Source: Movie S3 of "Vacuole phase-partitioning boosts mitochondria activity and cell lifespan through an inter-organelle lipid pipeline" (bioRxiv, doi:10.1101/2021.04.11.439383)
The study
The authors starve budding yeast (Saccharomyces cerevisiae) of glucose, either acutely or gradually, and use live fluorescence imaging and gene deletions to study the membrane of the vacuole (the yeast counterpart of the lysosome) and its relation to other organelles.

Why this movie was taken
It follows two vacuole membrane markers together in living cells. The cells are the control W303 strain after 24 h of acute glucose restriction (medium started at 0.4% glucose instead of 2%). GFP-Pho8 (cyan) is a transmembrane vacuole protein known to prefer the sterol-poor, liquid-disordered (Ld) membrane. Ivy1-mCherry (magenta) is a vacuole protein known to prefer the sterol-rich, liquid-ordered (Lo) membrane. Two different cells are shown side by side (Cell #1 left, Cell #2 right), each as a single focal plane through the equator of the vacuole. No other organelle is labelled. The printed clock runs from 0.00 to 31.86 s over 60 frames, about 0.54 s apart. Scale bar 1 µm.

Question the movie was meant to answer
Where is each of the two markers found in these vacuoles, and how does its distribution behave over about half a minute?

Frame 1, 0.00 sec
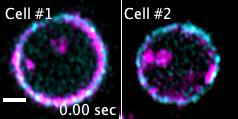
The vacuole is yeast's acidic, degradative organelle, and its limiting membrane can sort lipids and proteins laterally. In other work on starved or stationary-phase yeast, it separates into sterol-rich Lo and sterol-poor Ld domains, and Lo regions can be sites where lipid droplets are engulfed by microautophagy. Pho8, the transmembrane alkaline phosphatase, reports Ld membrane. Ivy1, an inverse-BAR protein that binds the cytosolic face through lipids and the Rab Ypt7, reports Lo. The experiment asks whether the two occupy separate zones after 24 h of acute glucose restriction, and whether those zones persist.

Each cell now has one large, round vacuole. Pho8 runs around nearly the whole rim, and sharp, alternating Pho8-only and Ivy1-only sectors are not evident. In Cell #1, Ivy1 shares long stretches of that rim, though unevenly. In Cell #2, it gathers in short patches, strongest on the side facing Cell #2's outer right flank. Both vacuoles also hold Ivy1-rich bodies inside the rim with little Pho8, including a bright adjoining pair in Cell #2. These are probably inward folds or vesicles made from Ivy1-bearing membrane that excluded Pho8, but one focal plane cannot show whether they remain attached, and their cargo is unlabelled.

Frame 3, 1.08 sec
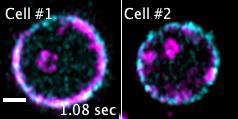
The Ivy1-rich bodies inside both vacuoles move within about a second, while the rim's main pattern holds. In Cell #2, the larger body parts from its neighbour and shifts roughly half a micrometre deeper into the lumen. The smaller one stays beside the rim, so it may still be attached. In Cell #1, bodies change place so much between frames that I cannot match them one to one, and a patchy Ivy1 ring now lies well inside the lumen. This favours free vesicles over fixed folds for the mobile bodies: thermal diffusion in a watery lumen could carry submicrometre vesicles this far without motors, though tethering out of plane remains possible. The ring suggests Ivy1 on the membrane around an unlabelled interior, though a cluster of smaller vesicles could look similar.

Ivy1's strong rim patch in Cell #2 stays put, as does Cell #1's Ivy1-poor upper-left arc, so these larger differences outlast the vesicles' movements.

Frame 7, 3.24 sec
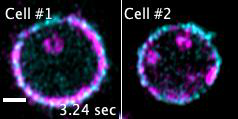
The lumenal bodies in both vacuoles behave as mobile, Ivy1-bearing compartments while the rim keeps its lateral organization. In Cell #1, a body nearly 1 µm across drifts, jumps roughly 0.7 µm in about half a second, then shifts again. Its hollow Ivy1 outline keeps recurring, favouring one vesicle over a cluster, and thermal diffusion could produce such irregular steps. In Cell #2, the larger body returns to the rim, then moves inward again without visibly merging, while its smaller neighbour stays close to the membrane, as if tethered or confined. If these vesicles arose by inward budding, Ivy1's cytosolic face would now line their interior, shielded from vacuolar hydrolases; no budding is seen here.

Cell #2's lasting rim patch carries about three times as much Ivy1 as the rest of that rim, yet its Pho8 is close to the rim's average. Cell #1's arc meets Ivy1 at fairly abrupt edges and holds only about a quarter of the Ivy1 found elsewhere, but its Pho8 is about a fifth lower too, not enriched. Ivy1 is therefore sorted along the membrane without a matching, opposite pattern of Pho8. Ivy1's Lo preference could still hold it in place, with Lo–Ld domains too small to resolve here, and so could binding partners.

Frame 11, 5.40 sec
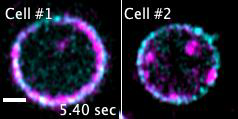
The rim holds its Ivy1 zones while the lumenal bodies keep wandering, so membrane sorting is far more stable than vesicle position. In Cell #2, the larger Ivy1 body touches the rim, draws about half a micrometre away, touches again, then moves about 0.7 µm inward in the last half second without visibly fusing. The smaller body stays beside its stretch of rim, and the dense Ivy1 patch barely shifts.

Cell #1's ring-like body becomes irregular and dim, while a second, compact body appears near the opposite side and is gone about a second later. These bodies probably crossed the focal plane; degradation is unlikely to explain such rapid appearance and loss. The changing outline weakens my earlier preference for one vesicle over a cluster.

Cell #2 also keeps a small outward projection bearing Pho8 but little Ivy1, whose outline flexes. It may be an Ld tubule or an attached vesicle, but one plane cannot tell.

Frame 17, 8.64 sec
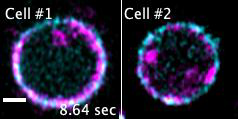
The rim keeps its uneven Ivy1 pattern while the lumenal bodies keep moving past it. Cell #2's dense Ivy1 patch and Cell #1's Ivy1-poor arc are now more than 8 s old. Just below Cell #2's patch, a stretch of rim also stays almost free of Ivy1 while keeping most of its Pho8. In fluid membranes generally, a freely diffusing protein would blur a patch about 0.8 µm long within seconds, so something probably holds Ivy1 there, such as Lo lipid preference or binding partners.

In Cell #1, the lumenal Ivy1 body fades out, stays absent for about 1.5 s, then returns as a loose, ring-like pair and nears the rim by the arc. If it is the same body, this supports passage through the focal plane rather than breakdown.

In Cell #2, the larger body crosses about 1 µm of lumen, comes up beside the Ivy1 patch, then draws away, dim and diffuse, probably partly out of focus. The patch remains distinct, so there is no sign of fusion. The smaller body never leaves its stretch of rim, strengthening the case for tethering, although its varying brightness suggests it moves vertically.

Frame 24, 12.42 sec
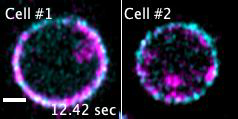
The lumenal vesicles keep roaming while the rim's large zones hold, with Cell #2's Ivy1 patch and Cell #1's Ivy1-poor arc now over 12 s old. The finer beading of both markers changes from frame to frame, so only the broad zones can be read as stable domains.

In Cell #2, the larger body drops out of the plane, returns within about half a second, then sharpens into a round profile about 0.7 µm across, dimmer at its centre in places. That fits Ivy1 on a closed vesicle's membrane, though its contents remain unknown. It ends near the rim opposite the arc of strongest Pho8, still distinct from it. The smaller body briefly shows a gap from the rim, then fades in place. Its centre wavers by only about 0.04 µm while the larger body steps up to half a micrometre between frames, so it is probably anchored by a short tether or by a neck outside this plane.

In Cell #1, a compact Ivy1 body lies against the lower rim for a single frame at 9.72 s while the loose body is in focus in the upper lumen, so these are two separate bodies. The loose one drops from view once, then reaches the Ivy1-rich flank just over 1 µm from its start, a path that diffusion or slow flow of lumenal fluid could explain.

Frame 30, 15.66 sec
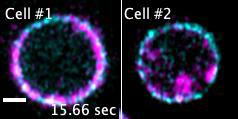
The larger lumenal vesicle in Cell #2 slows while the rim zones persist. It stays in focus throughout, drifting only about half a micrometre in 3 s before settling beside the nearby rim. Viscous drag near a membrane slows diffusion, so proximity could explain this, as could transient adhesion. Its Ivy1 remains concentrated and poor in Pho8, with no spread into the rim, so contact again brings no visible fusion. The vesicle's outline shifts between solid and mottled, leaving open whether it is one body or a tight cluster.

The smaller body brightens and dims in the same spot, often with a dark gap from the rim. Its centre again stays within about 0.1 µm, far less than even the slowed vesicle drifts, which supports a short tether with some tilt or vertical movement.

Cell #1's loose body is gone within half a second; a small Ivy1 bulge appears once in the same area, then vanishes, again fitting movement out of plane. The Ivy1-poor arc persists beyond 15 s: its edge on the Ivy1-rich right flank stays put, while the opposite edge blurs and recovers. Cell #2's dense patch is equally stable.

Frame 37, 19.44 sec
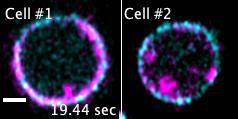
In Cell #2 the larger vesicle lingers by the membrane, then moves off, so contact with the rim has not captured it. For nearly 3 s it stays within about 0.3 µm, then travels roughly 0.8 µm along the inside of the rim in the last second. That argues against firm adhesion; weak, reversible contact or hindered diffusion remains possible. Its centre is dimmer in places, as expected of Ivy1 on an enclosing membrane, and it stays poor in Pho8. The smaller body again never leaves its neighbourhood.

In Cell #1 a faint Ivy1 spot crosses the lumen for one frame, and about a second later an Ivy1-rich, Pho8-poor knob juts inward from the lower rim, absent half a second before. A compact spot showed at nearly the same place for one frame at 9.72 s. A fold or a body held there could come and go through the focal plane, but so abrupt an arrival also fits a free vesicle drifting in beside the membrane.

The rim's broad zones, Cell #1's Ivy1-poor arc and Cell #2's dense patch, persist beyond 19 s.

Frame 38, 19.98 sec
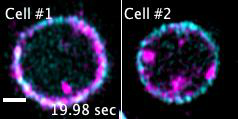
The knob on Cell #1's lower rim now looks like a vesicle lying beside the membrane rather than a fold of it. Within half a second its Ivy1 condenses into a compact, Pho8-poor body about 0.5 µm long, with a narrow dark gap between it and the rim. Scission of a bud could also leave a gap, but the knob had appeared only one frame earlier and no thinning neck is seen, so a vesicle drifting into focus and then slightly inward is likelier. A connection out of plane remains possible.

In Cell #2, the larger body moves about another 0.5 µm along the inside of the lower rim and becomes dimmer and mottled, probably tilting or leaving focus. The smaller body sharpens in its usual place, again fitting tilt or vertical movement of a tethered body. A small Ivy1 spot appears in the upper lumen, too brief so far to interpret.

Cell #2's Ivy1 patch holds, as does Cell #1's Ivy1-poor arc, though its left edge is blurred again.

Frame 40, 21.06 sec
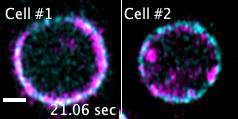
The vesicle reading for Cell #1's lower body gains support: its compact Ivy1 signal is gone within half a second, leaving no fold or stump on the rim, so it probably left the focal plane. As it goes, a loose Ivy1 body sharpens in the upper lumen, nearly 2 µm away, then dims. These are probably two separate vesicles rather than one that crossed the lumen, since a compact and a loose body were in focus together at 9.72 s.

In Cell #2, the larger body's Ivy1 spreads into a dim, mottled haze over 1 µm wide, then faint scattered specks. Defocus is likeliest, given its earlier returns, but a cluster coming apart could look similar. The smaller body stays compact beside its stretch of rim, still separated by a gap. The spot in the upper lumen lasts only one frame.

Cell #2's Ivy1 patch persists, and the left edge of Cell #1's Ivy1-poor arc sharpens again, so its blurring was not lasting domain mixing.

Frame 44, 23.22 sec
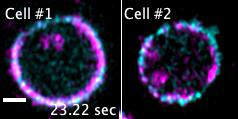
Cell #2's larger vesicle probably left the focal plane and came back, since its diffuse Ivy1 haze gives way to one body. Haze and specks fill the lower lumen for about a second, then a compact spot sharpens near the lower rim and, half a second later, is a mottled, Pho8-poor profile about 0.7 µm across, its earlier size. This favours defocus over a cluster coming apart, although a different vesicle could have arrived. The smaller body appears to touch its stretch of rim, then dims in place, again fitting confinement with vertical movement.

In Cell #1, a compact Ivy1 body appears for one frame while a faint trace sits in the upper lumen, strengthening the case for at least two vesicles. The upper one then returns as a loose pair, one member ring-like.

Cell #2's Pho8-rich arc also extends a flexing outward projection with little Ivy1, perhaps a pliable Ld tubule or an attached vesicle. Cell #2's Ivy1 patch and Cell #1's Ivy1-poor arc persist beyond 23 s.

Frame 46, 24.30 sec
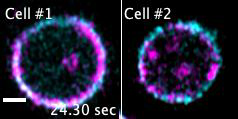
The lumenal vesicles keep moving freely while the rim's zones hold. In Cell #1, the loose Ivy1 pair turns, its two members lying first side by side and then diagonally. It then becomes a ring-like body with a small spot beside it, about 1.1 µm deeper in the lumen. Shifting and turning together suggests two vesicles stuck to each other or one lobed body, though separate vesicles moving through focus could look similar. Thermal diffusion could carry a submicrometre body this far in a second.

In Cell #2, a single bright, Pho8-poor body appears between the earlier positions of the two bodies. Half a second later, a compact one is back in the smaller body's usual place and a dim, mottled one lies mid-lumen. Either the two briefly overlapped or the smaller sharpened while the larger defocused; the two later profiles give no sign of lasting fusion.

Cell #2's Ivy1 patch and Cell #1's Ivy1-poor arc persist beyond 24 s. Cell #2's outward Pho8 projection becomes much less distinct, so it either flexed out of plane or flattened.

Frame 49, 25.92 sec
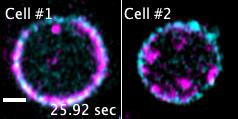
Cell #1's Ivy1-bearing vesicle reaches the membrane beneath the Ivy1-poor arc without transferring visible Ivy1 to it. The loose body leaves the plane and the lumen stays nearly empty for about a second. Then a compact, Pho8-poor spot about 0.4 µm across appears just inside the arc, while a faint trace remains mid-lumen. This again fits at least two vesicles moving through focus. So sudden an arrival, with no preceding dent, makes local budding unlikely, and the arc's position does not show where the vesicle formed.

In Cell #2, the larger body dims, condenses into a bright profile, then drifts about 0.4 µm toward the lower rim, supporting refocusing over breakup. The smaller body dims and brightens in place. A faint, ring-like Ivy1 profile in the upper lumen, where haze lay earlier, may be a third vesicle.

Cell #2's outward Pho8 projection returns, first as a spur and then as a stubby knob, favouring flexing over lasting flattening. Its Ivy1 patch persists beyond 25 s.

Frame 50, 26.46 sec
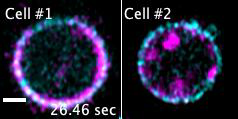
Cell #2's vacuole probably holds at least three Ivy1-bearing bodies, as the earlier faint upper-lumen profile is replaced by a bright, Pho8-poor one about 0.7 µm across. The larger body would have had to cross nearly 2 µm in half a second to account for it, and dim Ivy1 remains near that body's lower position while the smaller body stays, weaker, in its usual place. The upper vesicle therefore probably moved into focus as the lower one moved out, so size alone cannot identify the "larger body" after each disappearance.

In Cell #1, the compact vesicle beneath the Ivy1-poor arc is gone, leaving no Ivy1 patch on the arc and a faint trace mid-lumen. This favours departure from focus over fusion, although rapid dilution of so little Ivy1 could be missed.

Cell #2's outward projection now shows a Pho8 outline around a dark centre, as expected of a membrane-bounded bleb or attached vesicle. Its Ivy1 rim patch persists beyond 26 s.

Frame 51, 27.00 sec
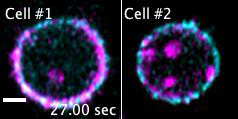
Cell #2's vacuole holds at least three separate Ivy1-bearing bodies, which now share the focal plane. The upper one drifts about 0.4 µm away from the rim, the diffuse lower signal condenses into a compact spot about 0.5 µm across, and the smaller body brightens against its usual stretch of rim. Seeing all three at once settles the count better than last frame's travel-distance argument. All remain poor in Pho8, as expected if their membrane came from Ivy1-rich domains, although the Ivy1-rich rim patch itself still carries near-average Pho8. The GFP on Pho8 also dims in acid, so acidified vesicles could hide some Pho8. The upper body's Ivy1 is now lopsided, with a dense side and a fainter, loop-like side, so it may be two adjoining vesicles or one that is tilted.

In Cell #1, an Ivy1 body about 0.6 µm wide sharpens close to the faint mid-lumen trace, supporting return into focus rather than new budding.

Cell #2's outward projection loses its clear Pho8 outline again, probably by flexing out of plane. Its Ivy1 patch and Cell #1's Ivy1-poor arc persist at 27 s.

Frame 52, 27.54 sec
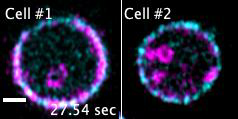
The Ivy1-bearing bodies in both vacuoles now look like closed membranes seen near their midplanes. In Cell #2, the upper body drifts about 0.4 µm toward the smaller body and sharpens into an Ivy1 ring about 0.7 µm across with a dimmer centre. This favours one vesicle over the adjoining pair suggested last frame, and its earlier lopsidedness was probably tilt or defocus. The ring's Ivy1 now meets that of the smaller body, but the two profiles remain distinct, so they touch or overlap without visible fusion. The lower body shifts about 0.5 µm toward the same side and becomes mottled, a step that diffusion could explain.

In Cell #1, the body keeps its position while its Ivy1 opens into a ring around a dark centre, denser on its lower side, with a small lobe that may be a second vesicle. Both rings remain poor in Pho8, and their contents are unlabelled.

Cell #2's Ivy1 patch and Cell #1's Ivy1-poor arc persist beyond 27 s.

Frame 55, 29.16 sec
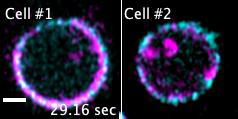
Contact between Cell #2's upper vesicle and the smaller body ends without lasting fusion. The upper Ivy1 ring first gives way to faint haze beside the smaller body, then to a weak, beaded strand, and finally returns as a bright, Pho8-poor crescent about 0.35 µm from where the ring lay, with a dim gap between the two. The strand could be a tether, but a defocused vesicle explains it as well. The crescent suggests a tilted vesicle or uneven Ivy1 on its membrane. The lower body turns hazy beside the rim and disappears; nearby rim Ivy1 rises briefly then drops back, favouring loss of focus over lasting membrane transfer.

In Cell #1, the Ivy1 ring drifts about 0.6 µm with its dark centre intact, further support for a closed vesicle, then becomes compact and finally a faint trace over 1 µm from its start, probably leaving focus.

Cell #2's outward Pho8 projection returns as a broad spur with little Ivy1, again fitting flexing. Its Ivy1 patch and Cell #1's Ivy1-poor arc persist beyond 29 s.

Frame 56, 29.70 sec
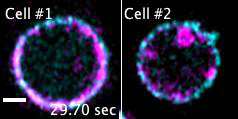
Cell #2's upper Ivy1-bearing vesicle leaves the smaller body's side and crosses about 0.8 µm of lumen to the upper rim in half a second. That makes the strand seen earlier between the two unlikely to have been a firm tether. A vesicle of this size in a watery lumen could diffuse that far in this time, so no motor or directed transport is needed. Its crescent fills out into a rounded, Pho8-poor profile about 0.75 µm across with a slightly dimmer interior, favouring a tilted or partly focused vesicle over a lasting gap in its Ivy1 coat. It now abuts a Pho8-bearing stretch of rim, but its Ivy1 stays concentrated and does not visibly spread along that membrane, so this is contact or close apposition without evident fusion. The smaller body dims in its usual place.

The rim beside Cell #2's outward Pho8 projection looks indented, again fitting a pliable membrane. Cell #2's Ivy1 patch persists, as does Cell #1's Ivy1-poor arc, though its left edge is blurred again. Only a faint Ivy1 trace remains in Cell #1's lumen.

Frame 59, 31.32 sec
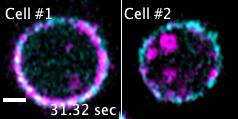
Cell #2's upper vesicle leaves the membrane with its Ivy1 intact, so about a second of close apposition ended without visible fusion. It lingers by the upper rim, opens into an Ivy1 ring around a dark centre, then moves about 0.45 µm toward the smaller body in the last half second. The ring again fits a closed, Pho8-poor vesicle near its midplane, and the pause and release fit hindered diffusion or weak, reversible contact. The smaller body brightens in place, while haze in the lower lumen gives way to a mottled third body, probably refocusing.

In Cell #1, three separate Ivy1 spots share the plane for one frame, the brightest near the right flank, then give way to a faint spot and a loose patch. My earlier count of at least two should probably be three, unless two spots belong to one lobed body.

Cell #2's outward Pho8 projection shortens to a stub. Its Ivy1 patch and Cell #1's Ivy1-poor arc persist beyond 31 s, so the broad rim zones outlast repeated vesicle encounters.

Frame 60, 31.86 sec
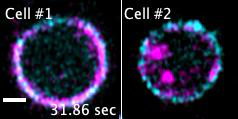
Cell #2's upper vesicle comes back against the smaller body, and the two Ivy1 signals merge into one lopsided profile with a bright core near the smaller body's usual place and a fainter lobe toward the lumen. Overlap, with the upper vesicle partly out of focus, is likelier than fusion, since their earlier contact also ended in separation, but the movie stops before this can be tested. The third body condenses almost in place from a mottled patch into a compact, Pho8-poor spot about 0.5 µm across, supporting refocusing. Cell #1's lumenal Ivy1 falls to faint traces, so its vesicles have probably left the plane.

Cell #2's Ivy1 patch and Cell #1's Ivy1-poor arc have lasted nearly 32 s, although the patch has become about a fifth dimmer and slightly shorter. Ivy1 is therefore stably sorted along the rim, but Pho8 is not reciprocally sorted: it is near average in the patch and slightly reduced in the arc. That is weaker than the opposite patterns large Lo–Ld domains would predict. Only the roaming Ivy1-rich vesicles clearly lack Pho8 signal, which suggests origin from Lo membrane, but acid could dim their GFP, no budding was seen and their cargo remains unknown.

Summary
After 24 h of acute glucose restriction, each cell's vacuole membrane distributes Ivy1 unevenly and encloses mobile, Ivy1-rich bodies. Pho8 lines nearly all of both rims. In Cell #1, Ivy1 shares much of the rim but falls to about a quarter along an upper-left arc. In Cell #2, it is two to three times denser in a patch about 0.7 µm long on the right flank, beside a stretch with very little. These features persist from 0 to 31.86 s, although the patch dims by about a fifth, the arc's left edge blurs and recovers, and finer beading fluctuates. Pho8 shows no opposite pattern: it stays near average in the patch and is slightly reduced, not enriched, in the arc. Lo preference, binding partners or both could hold Ivy1 in place.

The lumenal bodies move up to about 1 µm between nearby frames and pass in and out of focus, as diffusing vesicles would. Cell #2 shows three at once at 27.00 s. Cell #1 has at least two, seen together at 0.00 and 9.72 s, and perhaps three. Ring-like Ivy1 profiles (27.54 and 31.32 s) fit closed membranes. Vesicles repeatedly meet the rim or each other without clear fusion; the last overlap, at 31.86 s, is unresolved.

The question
The movie answers partly. Pho8 occupies nearly the whole rim, while Ivy1 occupies broad or patchy parts of it and the lumenal bodies, where Pho8 signal is close to that of the lumen. On the rim, therefore, Ivy1 is sorted but the two markers do not exclude each other at this resolution; clear separation is seen only in the bodies. The frames at 0.00, 12.42, 23.22 and 31.86 s show that the broad Ivy1 zones persist while the bodies move; 27.00 s best shows separate bodies. One plane in two cells cannot establish the zones' three-dimensional shape, the bodies' origin or how common the pattern is. Lipid order is inferred from the markers, not measured.

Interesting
1. Ivy1-rich, Pho8-poor bodies roam the lumen. They may be microautophagic vesicles pinched from Lo membrane, as in stationary-phase yeast, where raft-like domains engulf lipid droplets [PMC5462540]. GFP-Pho8 can itself enter by microautophagy when TORC1 is inhibited [PMC7542719], so its low signal here suggests selective uptake. However, GFP dims in acid [PMC4207750], so acidified vesicles could hide some Pho8. I am confident the bodies move, but unsure of their origin. Swapping the fluorescent tags or using a pH-stable one would test selectivity; faster volumetric imaging from earlier in starvation could catch budding, and lipid-droplet dyes and ESCRT or *NCR1/NPC2* mutants could test cargo and mechanism.

2. Cell #2's smaller body stays beside one stretch of rim, its centre varying by only about 0.05 µm over the movie, while other bodies typically step 0.3 µm between frames. It is probably anchored, as an unfinished invagination or a vesicle on a short tether; mere confinement is less likely. Repeatedly bleaching Ivy1 on the rim would drain a connected body but spare a detached one, and electron tomography could reveal a neck.

3. Cell #2 extends a flexing, Pho8-bearing, Ivy1-poor projection outward (23.22 s). It could be a soft Ld tubule, an attached vesicle or membrane deformed by a neighbouring organelle. I am confident it changes shape, but not what it is. Three-dimensional imaging with ER, nuclear and endosomal markers could distinguish these.

